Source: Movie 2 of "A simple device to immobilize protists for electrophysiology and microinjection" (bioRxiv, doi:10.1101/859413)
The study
The authors build a small Plexiglas device for work on the motile ciliate Paramecium tetraurelia. A transparent polycarbonate filter (nominal pore diameter 12 µm, smaller than the cells) is stretched over an outlet at the bottom of a 5 mm wide pool, and bath fluid can be drawn down through it.

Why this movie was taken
It tests the second way of driving the flow, called depression: the outlet goes to a sealed jar held at about −150 mbar, instead of a peristaltic pump. Depression is on between t = 10 s and t = 40 s. The paper's setup keeps the bath level constant by gravity perfusion. The view is greyscale transmitted light from above, one panel, no fluorescent marker. There is no printed clock or scale bar; the objective used and frame interval are not stated. Nothing in the frames is labelled, including the dark band at upper left. Many frames in the file are repeats.

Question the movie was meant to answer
How do the cells in the pool behave before, during and after depression is applied?

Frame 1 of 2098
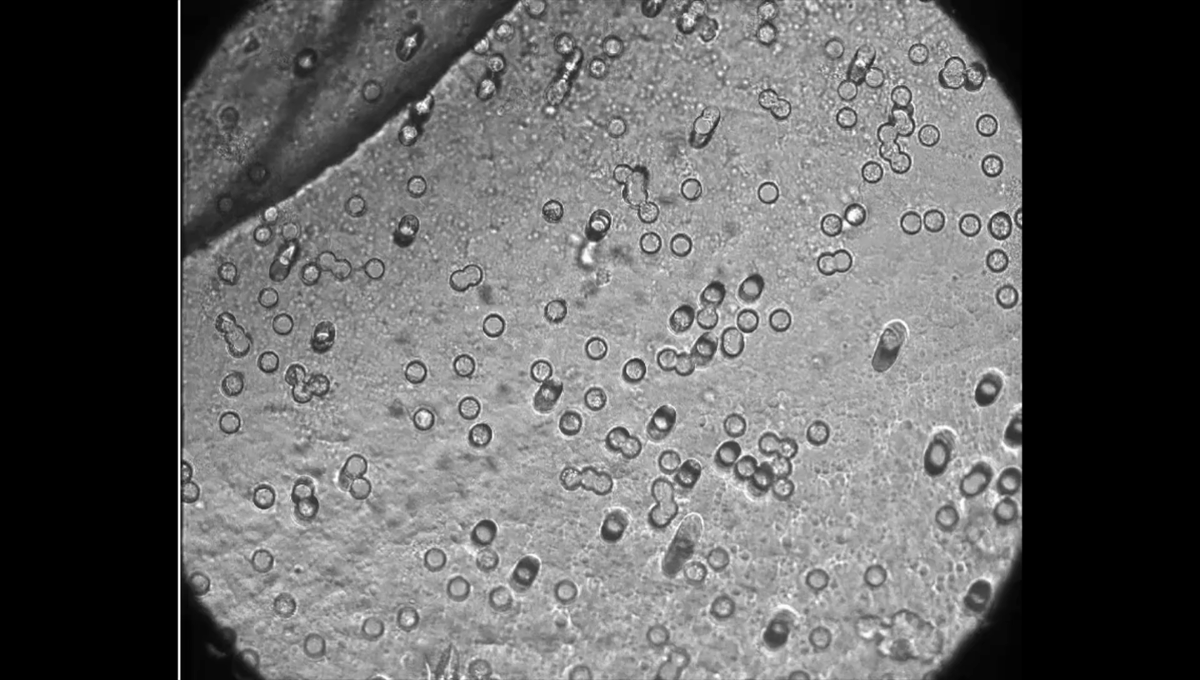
The system is a pool of swimming Paramecium tetraurelia above a porous floor. Each cell is typically about 120 µm long and 35 µm wide (known from other work) and covered with thousands of beating cilia that drive it forward along a helical path. On meeting an obstacle, it can depolarise, let calcium into the cilia, briefly reverse their beat and back away. In still fluid, its cilia and these avoiding reactions decide where it goes.

The experiment pits that propulsion against fluid drawn down through the filter. If the downward flow outruns swimming, cells should be carried onto the membrane, and pores narrower than their bodies should hold them there while bath fluid passes. Release of the suction then asks whether they remain alive and motile.

Depression is still off at this first frame, and I cannot identify a Paramecium in view. The many small rings are pores, not cells: taken as roughly 12 µm wide, they make a whole Paramecium several times longer than even the elongated profiles, which are probably pores crossing the filter obliquely. Some pores overlap into wider openings. The cells are presumably swimming elsewhere in the pool or above focus. The dark band is probably part of the device, since pores continue beyond it.

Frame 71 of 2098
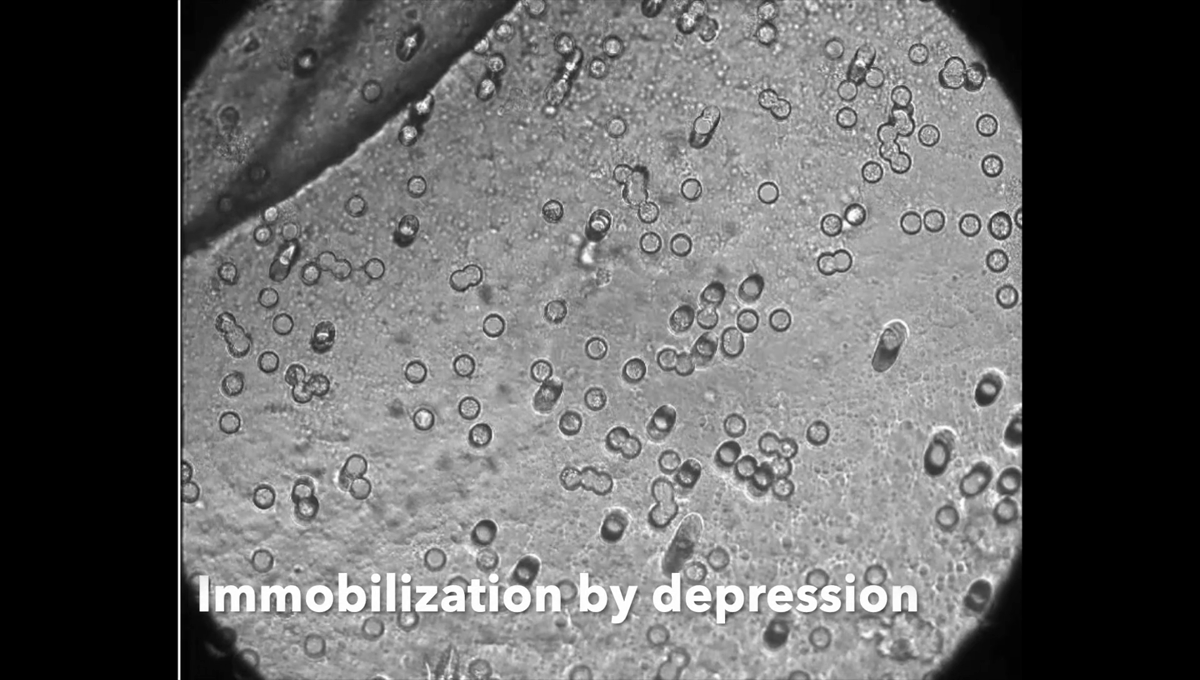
A Paramecium is already swimming freely above the filter. Its broad, soft shadow enters at the edge of the field beside the dark band about ten frames ago and is now near the centre. It advances roughly 90–110 µm every four frames, taking the pores as about 12 µm wide. At about 30 frames per second (a guess) that is 0.7–0.8 mm/s, within the 0.5–1 mm/s known for this species (PMC9946239), so cilia beating forward can account for it.

The pores beneath dim and blur but keep their places, so the body lies well above them and out of focus. The movement also shows that the opening is live footage under the title, not one held image. Depression should still be off, and nothing opposes the cell: it neither slows nor settles. Every ring and elongated profile stays fixed, as holes in a filter should, which supports reading even the longest ones as oblique pores.

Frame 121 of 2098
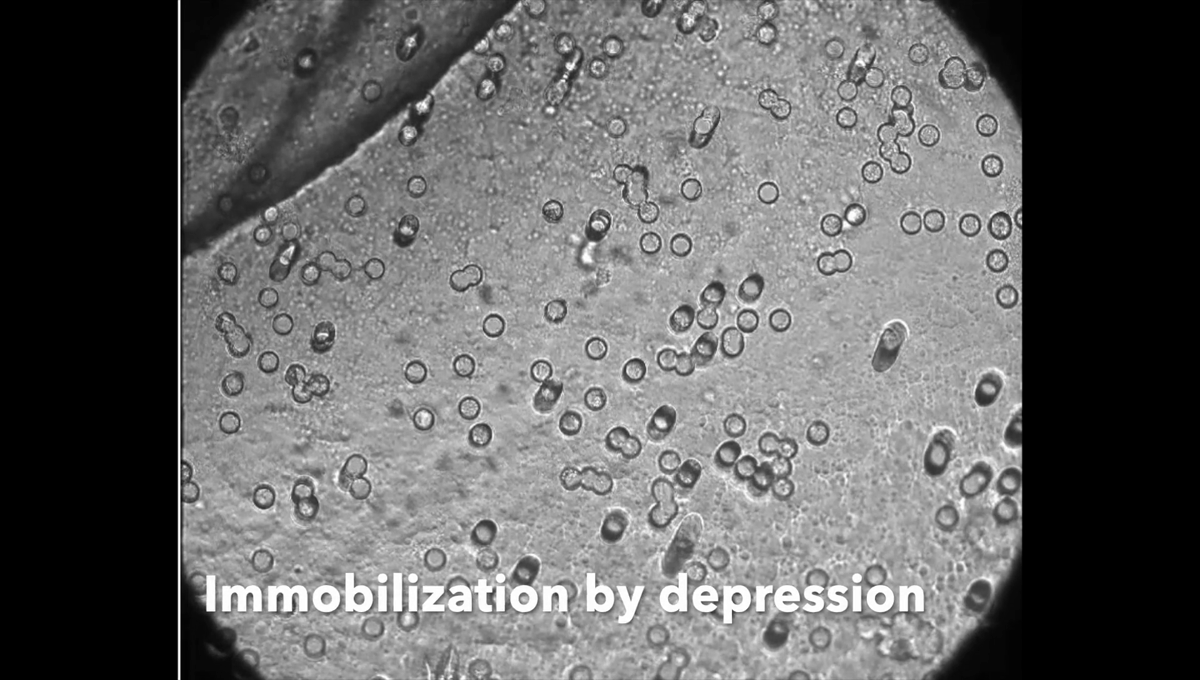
The Paramecium above the filter swims on across the whole field and leaves at the edge opposite its entry, within about 20 frames. It needs only about a second for the crossing, at the guessed 30 frames per second, and shows no halt or backing, so steady forward ciliary beating fits best. Its shadow pales and broadens on the way, probably because the cell is rising further from the focal plane; a drop in contrast over brighter membrane is also possible.

The membrane is then empty for some 20 frames before a second faint shadow begins to cut across the far corner, probably another cell above focus.

Every pore these cells pass comes back sharp, and none shifts, so the filter gives no sign of being pulled or flexed. With no cell held so far, this stretch is the baseline: swimmers cross above open pores and move on, as expected with depression off.

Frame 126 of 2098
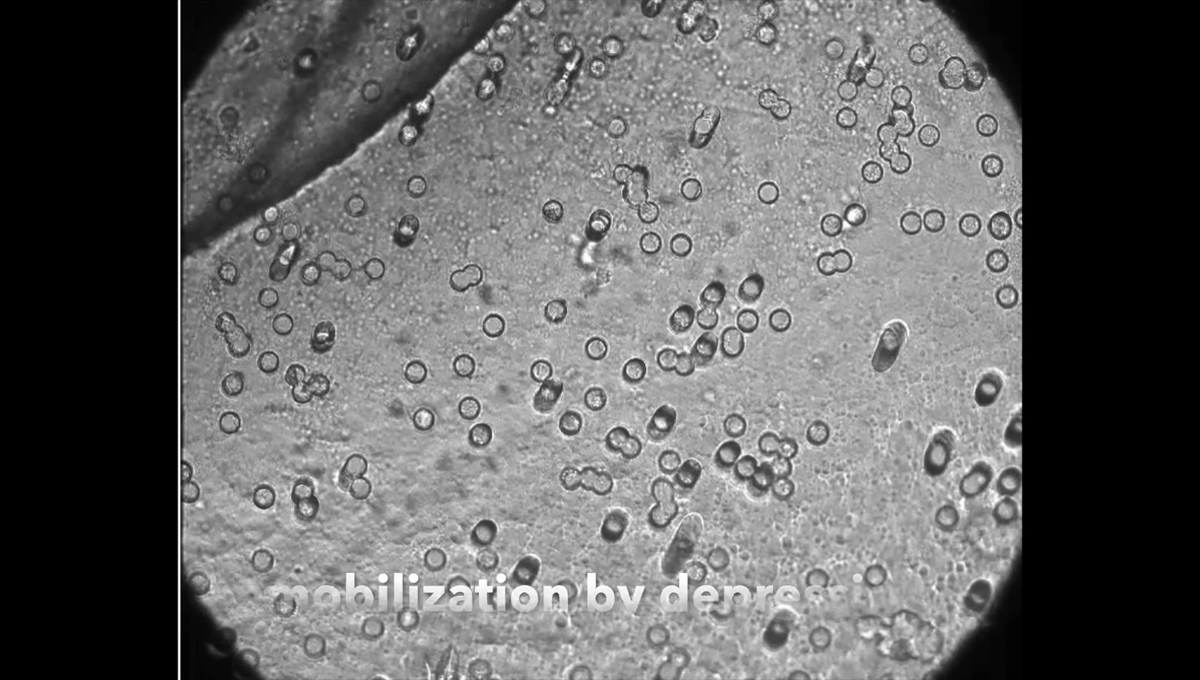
A second Paramecium is probably just leaving above the far corner of the filter. Its faint shadow slides along the edge of the field by about half a body length and is nearly gone, while the pores beneath keep their places, so the cell is above focus and moving on under its own cilia. Only part of it is in view, which leaves its size and exact heading open.

No cell lies on the membrane. The fading title uncovers a strip that had been partly hidden, and the parts now clear show only more pores, so a captive overlooked there is less likely. An empty membrane fits the period before depression, when no downward flow is imposed.

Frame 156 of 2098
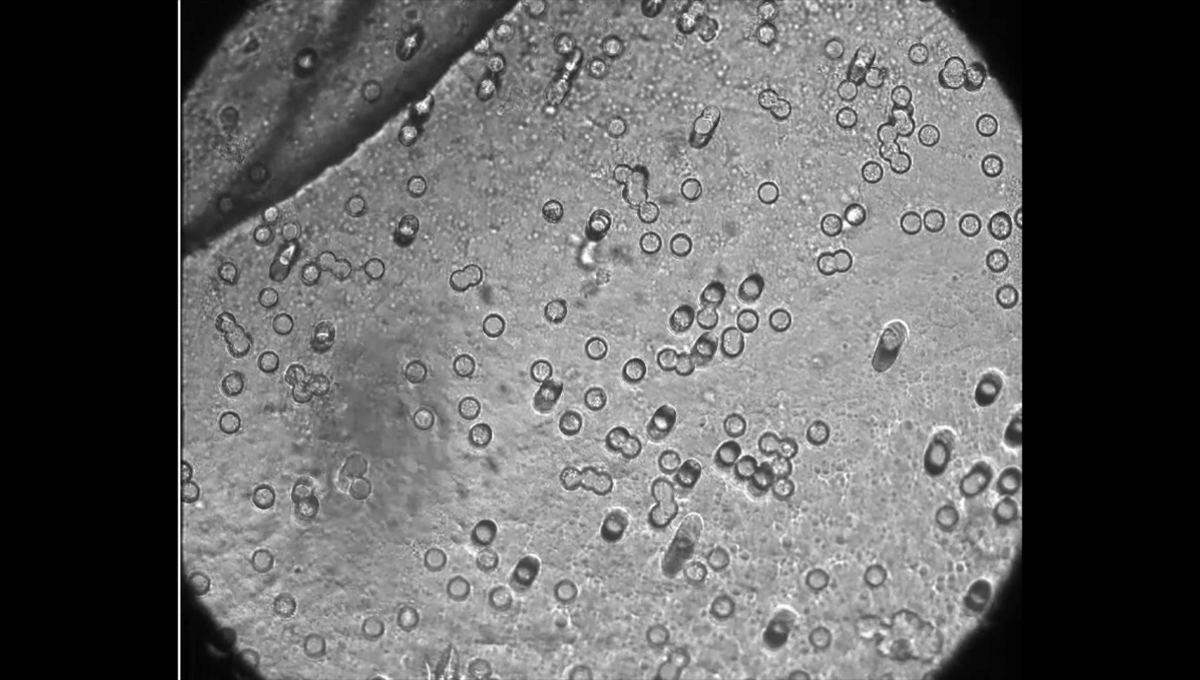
A Paramecium swims low enough over the filter to throw the most distinct shadow so far. It comes into view beside the dark band and within five frames has moved away from the band to the pore field further along. The pores beneath dim and blur but stay in place, so the body is above them, out of focus; the darker shadow than those of the earlier swimmers suggests it is nearer the membrane.

Taking the pores as about 12 µm wide, the shadow is roughly 100–150 µm long, near the size of one cell, and it has moved about one body length. Such rapid travel along its long axis fits ciliary propulsion, and the cell neither stops nor settles. Suction is presumably still off, so nothing should oppose it, though slow drift cannot be excluded.

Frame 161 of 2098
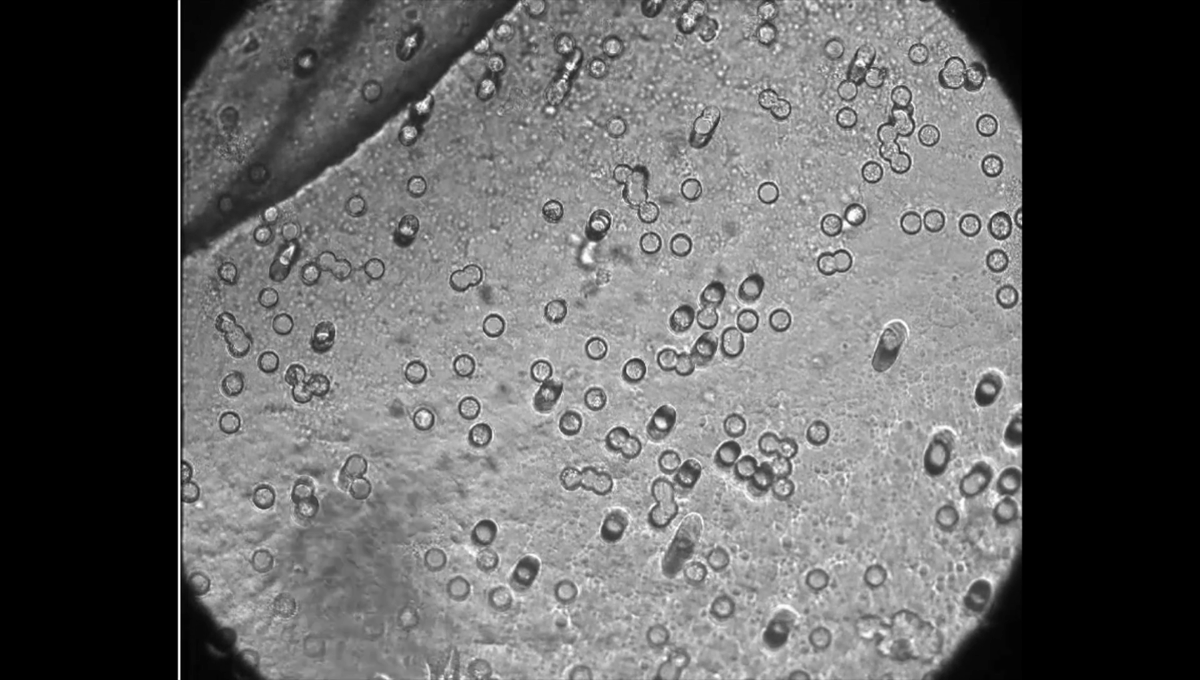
The Paramecium keeps swimming over the filter, still heading away from the dark band and toward the edge of the field. Its soft shadow has advanced about 80–100 µm on the same pore scale, a little under one body length. The pores it leaves behind return sharp and unchanged while those now beneath it dim, confirming that a body is passing above the membrane.

The continued advance, without a halt or backing, fits sustained forward beating of the cilia, with no avoiding reaction visible in this short stretch. If the file plays in real time at roughly 30 frames per second, which is only a guess, the speed would be about half a millimetre per second, within the known swimming range. No other suspended material visibly moves with the cell, so bulk drift looks less likely.

The shadow stays just as blurred, so nothing suggests the cell is being drawn down to the pores, as expected before depression.

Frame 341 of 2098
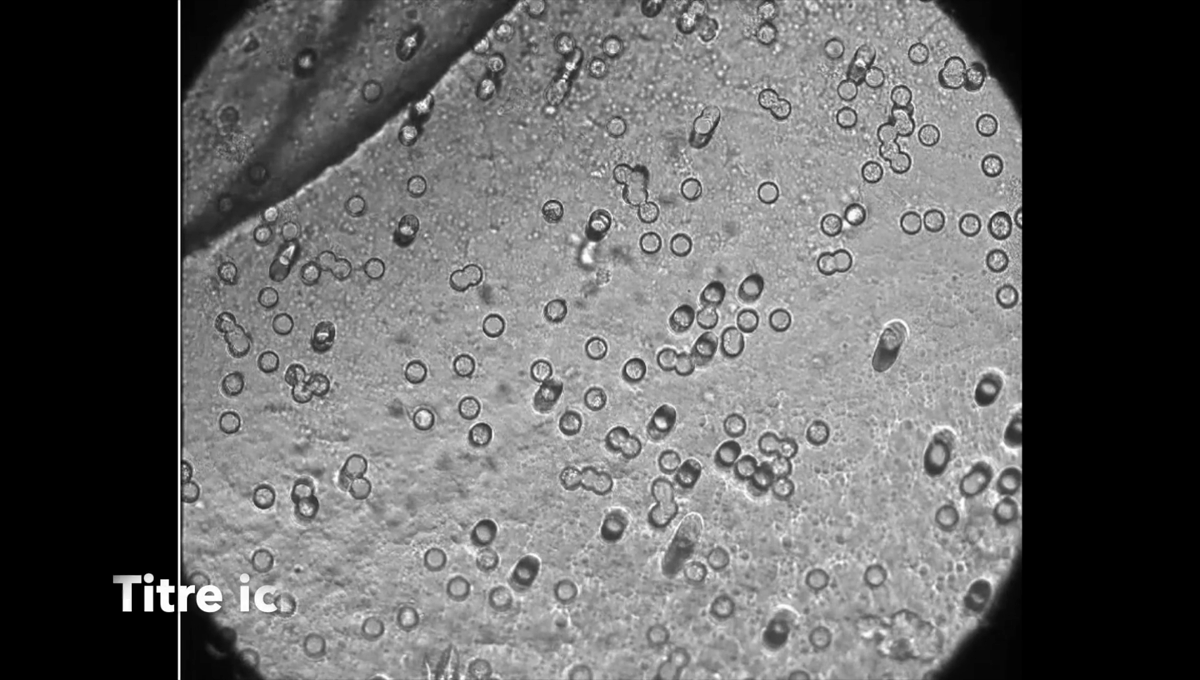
The Paramecium that was swimming over the filter leaves within ten frames without being caught, and others follow it. One enters at the far edge about 100 frames ago and crosses straight to the near edge in about 25 frames, roughly half a millimetre per second at the guessed frame rate. As it leaves, a second shadow comes in from the side and arcs to the near edge over about 30 frames. A fainter one then moves along the near edge; it could be the same cell returning. All stay blurred, and the pores they dim come back sharp.

So cells cross this part of the pool and move on, as expected when cilia set their course.

The caption now appearing is unfilled template text ("title here" in French). It comes where the companion movie of the pump method announces the pump being switched on, so it very probably stands where the start of depression should be named. At 30 frames per second this is about 11 s, close to the stated 10 s. The filter still holds no cell, and no effect of suction is visible yet.

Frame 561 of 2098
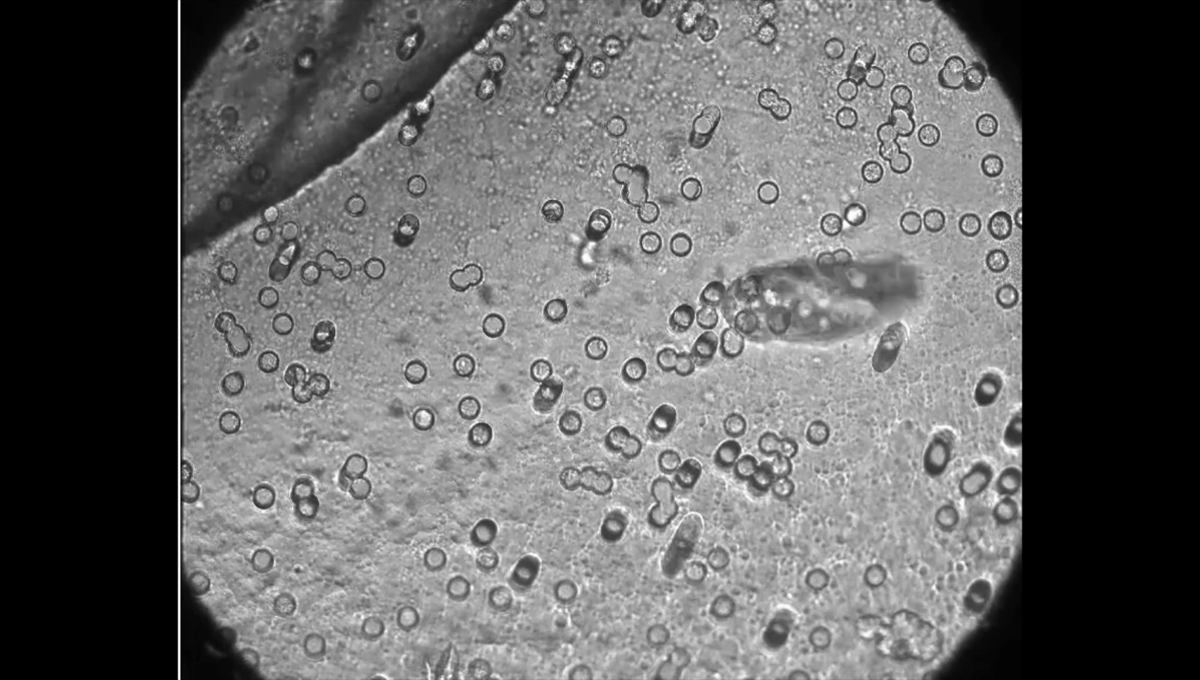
A Paramecium is brought down onto the filter, and its whole descent can be followed. A faint shadow comes in from the near edge about 85 frames ago, loops along that side of the field, turns back toward the centre and becomes steadily smaller and darker. It ends as the first cell here with a recognisable body, about 120 µm long and 45–50 µm wide on the pore scale, with bright rounded inclusions, probably vacuoles. Its path of about 600 µm in 2.8 s (assuming 30 frames per second) averages 0.2 mm/s, well below free swimming.

The trailing, inclusion-rich end sharpens over a few pores while the leading end stays blurred and higher. The cell probably touched down rear first and now lies tilted.

Downward flow outrunning its cilia would explain slow travel across the field combined with sinking, and depression should be on. A swimmer steering down to explore the floor could look similar, so capture needs it to stay put.

Earlier in the interval only higher, fainter cells pass, so reaching the membrane probably depends on a cell first straying into the flow near the pores.

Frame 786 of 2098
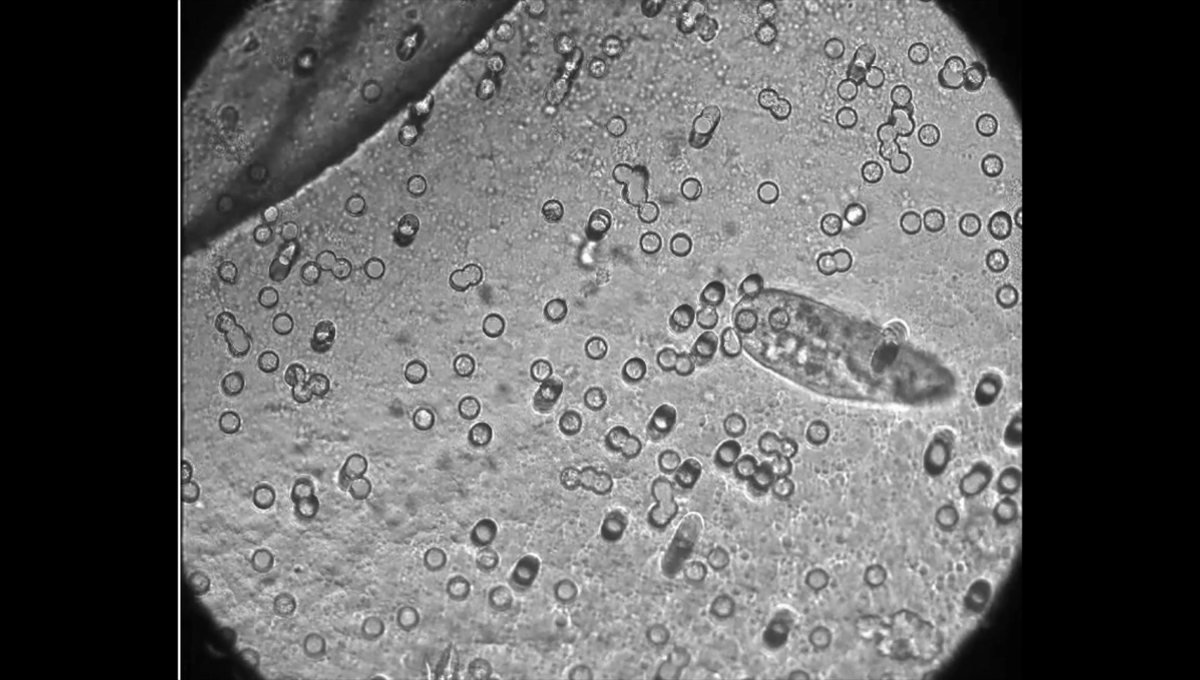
The Paramecium is now held against the filter, so the provisional capture looks real. One end stays over the same few pores while the rest of the body swings about that anchor by roughly 20–25°, bringing its free end across a large oblique pore. Most of the swing is early; for at least the last 110 frames the cell hardly moves, long enough for a free swimmer to leave the field.

Its apparent length grows from about 120 to 140 µm on the pore scale as its outline sharpens, so the tilted body has probably been drawn flatter. The free end is still softer, perhaps slightly raised. Flow into the covered pores would press the cell down, each added pore strengthening the hold. Contact-induced resting on a surface, known in Paramecium, is a weaker alternative.

A faint shadow, probably another cell, passes nearby early on without being caught. The captive's membrane looks intact, but I cannot see whether its cilia beat.

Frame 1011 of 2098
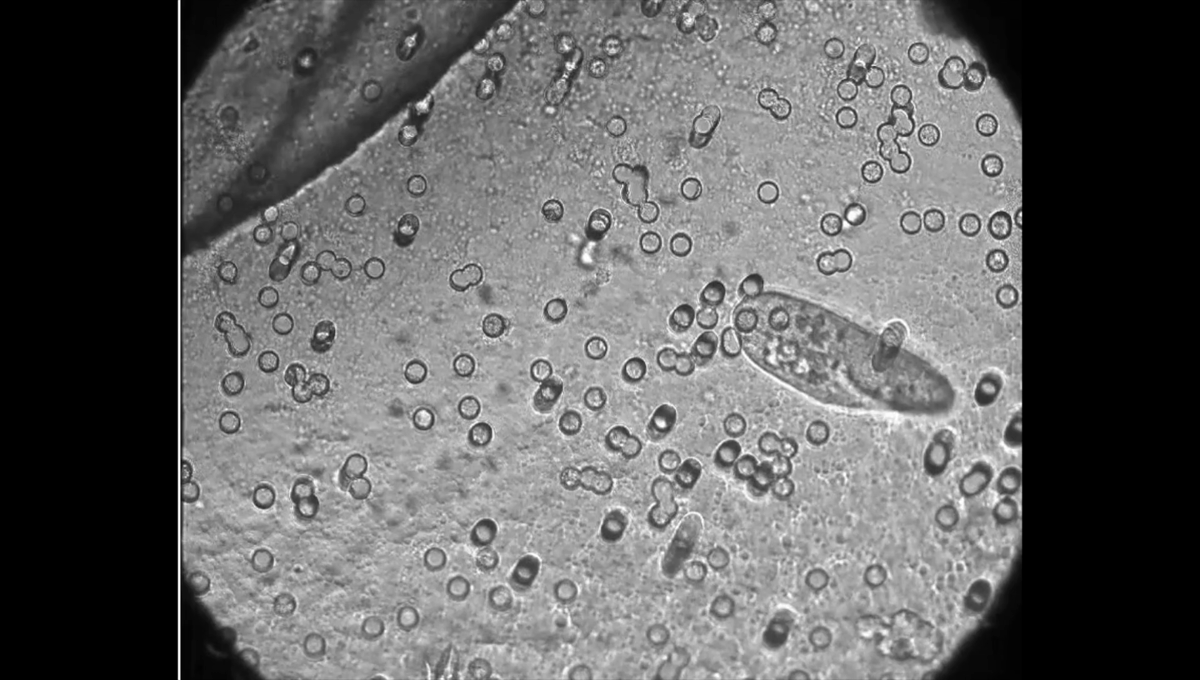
The suction appears to hold the first Paramecium more firmly. Its anchored end stays over the same pores, while its free end, previously blurred, sharpens against the filter and shifts only slightly. The large oblique pore beneath that end also becomes clearer, so the raised part has probably been drawn down. A pale fold along one flank could be the oral groove or a deformation of the pressed cell surface; one view cannot decide.

A small dark particle drifts to a previously clear pore and then appears lodged in or over it, independent evidence that bath fluid is entering the pores.

Capture is not uniform. A second cell lies in focus along the far edge, then mostly leaves view. A dark part remains in that corner and swings in and out once, so this is probably the same cell, caught beyond the field but still turning. A third slides in sharply at the opposite edge, inclusion-rich end first. It turns, then leaves with that end trailing, so it reverses along its own axis, all within 38 frames. Backing away, as in an avoiding reaction, could do this. Near the membrane, some cells apparently still escape, perhaps where fewer pores lie beneath them.

